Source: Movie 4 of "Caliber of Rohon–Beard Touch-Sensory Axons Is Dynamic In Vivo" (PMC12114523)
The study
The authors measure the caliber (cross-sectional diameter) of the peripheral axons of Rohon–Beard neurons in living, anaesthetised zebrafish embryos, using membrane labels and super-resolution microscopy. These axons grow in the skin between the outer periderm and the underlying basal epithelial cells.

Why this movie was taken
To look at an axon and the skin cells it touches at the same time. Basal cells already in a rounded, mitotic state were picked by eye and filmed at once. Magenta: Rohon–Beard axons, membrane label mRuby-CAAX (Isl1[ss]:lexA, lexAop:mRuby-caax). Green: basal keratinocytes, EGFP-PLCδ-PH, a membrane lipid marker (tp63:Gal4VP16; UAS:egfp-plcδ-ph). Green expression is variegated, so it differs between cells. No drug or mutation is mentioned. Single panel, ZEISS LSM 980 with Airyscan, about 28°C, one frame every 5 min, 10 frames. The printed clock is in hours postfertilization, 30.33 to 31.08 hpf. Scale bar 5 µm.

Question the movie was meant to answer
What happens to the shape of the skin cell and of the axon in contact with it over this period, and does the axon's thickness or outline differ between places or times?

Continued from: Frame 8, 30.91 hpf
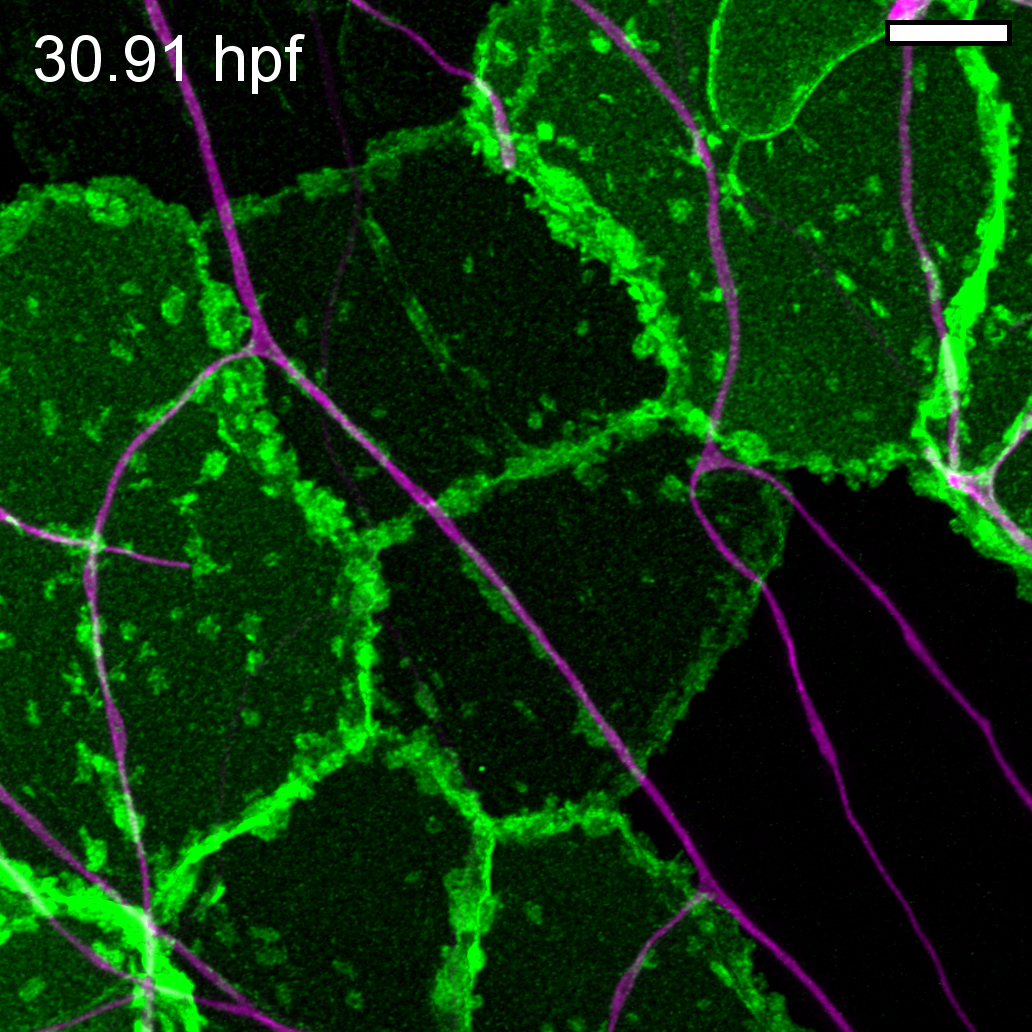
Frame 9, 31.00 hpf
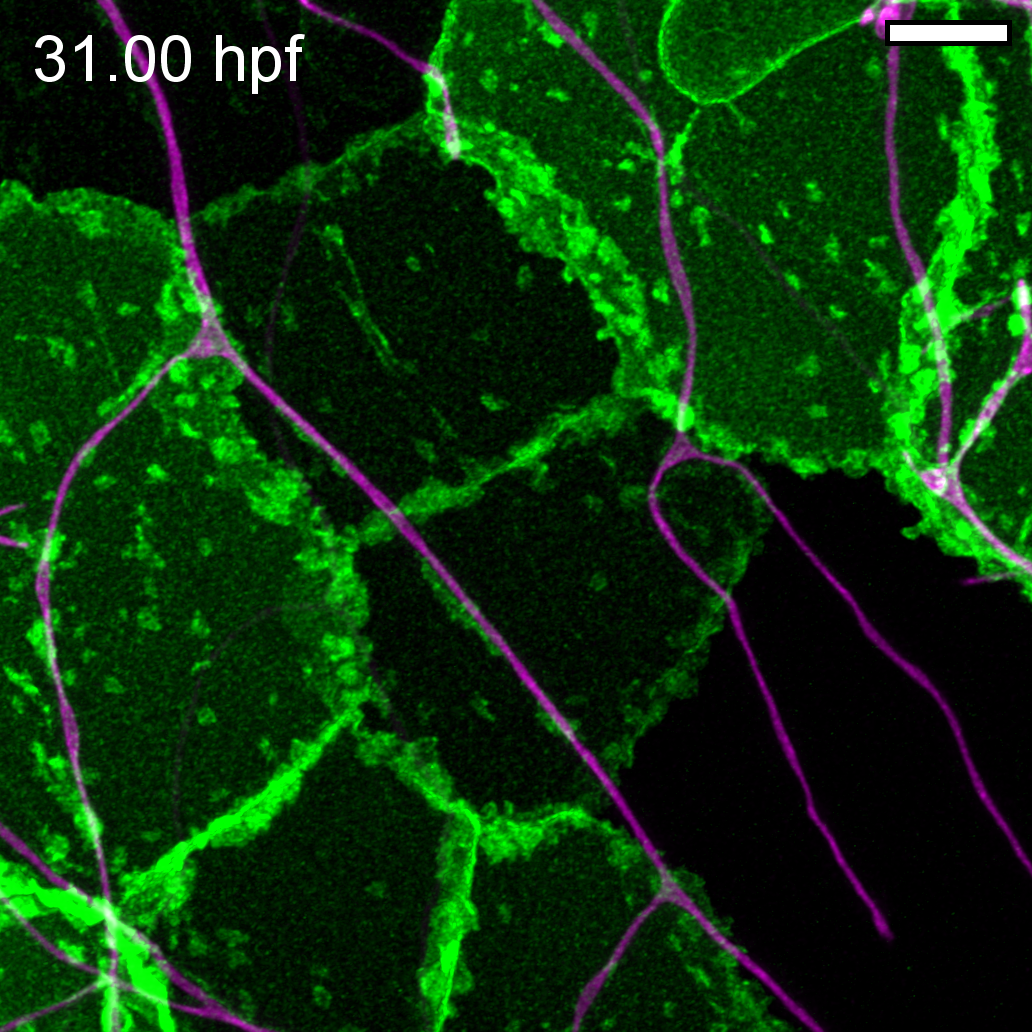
The daughters hold their shape while the free axon endings stay restless, so terminal exploration appears independent of the completed division. Their shared border stops lengthening at about 14 µm. The crossing axon passes it nearly straight, still slightly broader there, with no furrow kink returning. Axons and upper basal cells shift together by about 2 µm but lower basal borders move much less, so this is probably embryo movement rather than migration.

The second axon's free branch, which had left the field, retracts at least 4 µm to a slightly swollen tip, and its fusiform swelling has mostly smoothed out. Its sister branch becomes wavier, perhaps from lost tension. An ending over the labelled neighbour also withdraws about 5 µm and no longer crosses that cell's axon, while a short process appears over the unlabelled cell.

The upper daughter's fold is again clearly two parallel lines, so its fading in the last frames was not steady loss. The smooth domain withdraws another 1 µm or so, its strand lengthening toward the second axon, which fits a tether.

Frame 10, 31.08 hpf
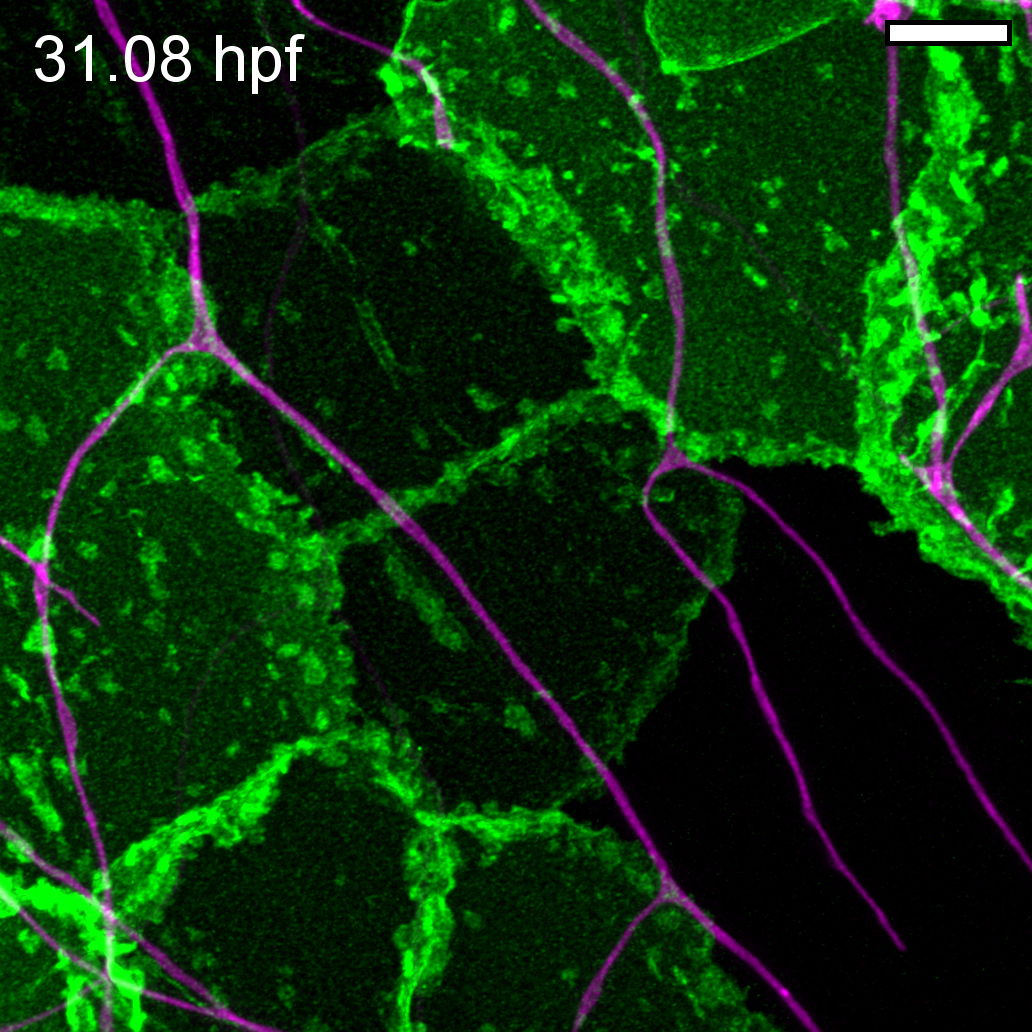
The daughters keep their shape to the end of the movie, with a shared border steady at about 14 µm, while nearby axon endings keep exploring. Basal membranes shift about 1–2 µm relative to nearly stationary axons, re-exposing the PH-labelled track beside the crossing axon in the lower daughter, about 1.6 µm away. This repeats the earlier offset, so it supports axon-associated domains in the basal membrane and transient tissue or embryo movement more than migration.

The crossing axon remains unkinked and broader near the shared border, as it was in mid-cell before cleavage. Cleavage thus bent it only temporarily. The stretches on either side stay near 0.4 µm, slimmer than the roughly 0.5 µm seen over the rounded cell, but a lasting effect of division cannot be separated from ordinary fluctuation. The fainter axon has straightened only partly; it still lies closer to the crossing axon than before the furrow drew it in.

Over the labelled neighbour, the ending that had withdrawn regrows about 5 µm and again crosses that cell's axon. The second axon's free branch advances just under 1 µm and its tip slims, while its sister straightens.

The upper daughter's fold persists faintly. The smooth domain withdraws another 1 µm or so and its strand is no longer visible; the presumed tether may have detached or collapsed.

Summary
Rohon–Beard touch axons lie against basal keratinocytes that keep dividing, so they must tolerate changing cell shapes. At 30.33 hpf one basal cell, about 17 µm across, was already rounded, with a branch of a labelled axon running across it and a much fainter axon forking on its flank. The cell lengthened by 30.41 hpf, probably in anaphase, and was deeply furrowed from both flanks at 30.50 hpf. By 30.58 hpf PH-labelled membrane spanned the cleft; abscission could not be judged. The daughters then spread into angular neighbours, their shared border lengthening from about 12 µm to 14 µm by 30.91 hpf and then holding.

The crossing axon stayed continuous. It was drawn into a kink of about 36° at the furrow at 30.50 hpf and was back near its earlier 15° bend by 30.58–30.66 hpf. A second axon's branch point on the opposite flank moved inward and then back out. The faint axon's fork was also pulled in, by about 2 µm, and returned only partly. Together these suggest mechanical coupling through skin contacts. Free axon endings kept growing and retracting throughout. Shifts between axons and basal membranes (30.41, 30.75–30.83, 31.08 hpf) probably reflect embryo or tissue movement.

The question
The movie answers partly. The shape change is clear: the rounded cell elongates, cleaves and re-flattens into two daughters (30.33–30.66 hpf), while the axon bends at the furrow and recovers within about ten minutes. Axon outline therefore varies in time, most clearly between 30.41, 30.50 and 30.66 hpf.

Caliber also varies. A swelling of about 0.6–0.8 µm lies mid-cell before cleavage, at the kink during it and at the daughter border afterwards, so it predates the furrow. The stretches beside it were beaded and about 0.4–0.5 µm wide over the rounded cell, slimmed to about 0.35 µm at 30.50 hpf and stayed near 0.4 µm, while the same axon off the cell, and a neighbouring branch, hardly changed. This thinning coincides with cleavage, but whether cleavage causes it is unresolved: only one division is shown, 5 min sampling is coarse, the widths approach the resolution limit, and the authors' Movie 2, made to show rapid caliber changes, has fluctuations of similar size.

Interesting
1. PH-labelled tracks run parallel to the crossing axon and are exposed beside it when layers shift (30.75, 31.08 hpf). They fit the PI(4,5)P2-rich domains known beneath Rohon–Beard axons, which also gather GFP-CAAX and appear before ensheathing channels (PMC6450671). I am fairly confident. Here the track looks stronger and more continuous at 30.50 hpf than in the rounded cell, so mitosis may weaken it and cytokinesis restore it; confidence in that is low. Imaging many divisions with PH and CAAX labels in the same basal cells would test it.

2. The axon ending over the dividing cell withdraws to the border with the labelled neighbour by about 30.75 hpf and stays near it to 31.08 hpf. Division might make the surface less adhesive, or the tip may simply be exploring. Confidence in a causal link is low, since endings over non-dividing cells also retract. Compare endings over many dividing and non-dividing cells, and block mitosis.

3. The smooth, membrane-bounded domain in the neighbour retreats roughly 14 µm over the movie, tapering and briefly trailing a strand near an axon. It could be a fold or the imprint of an unlabelled cell. The retreat is clear, its identity is not. Label periderm, immune and pigment cells, and inspect it in depth.

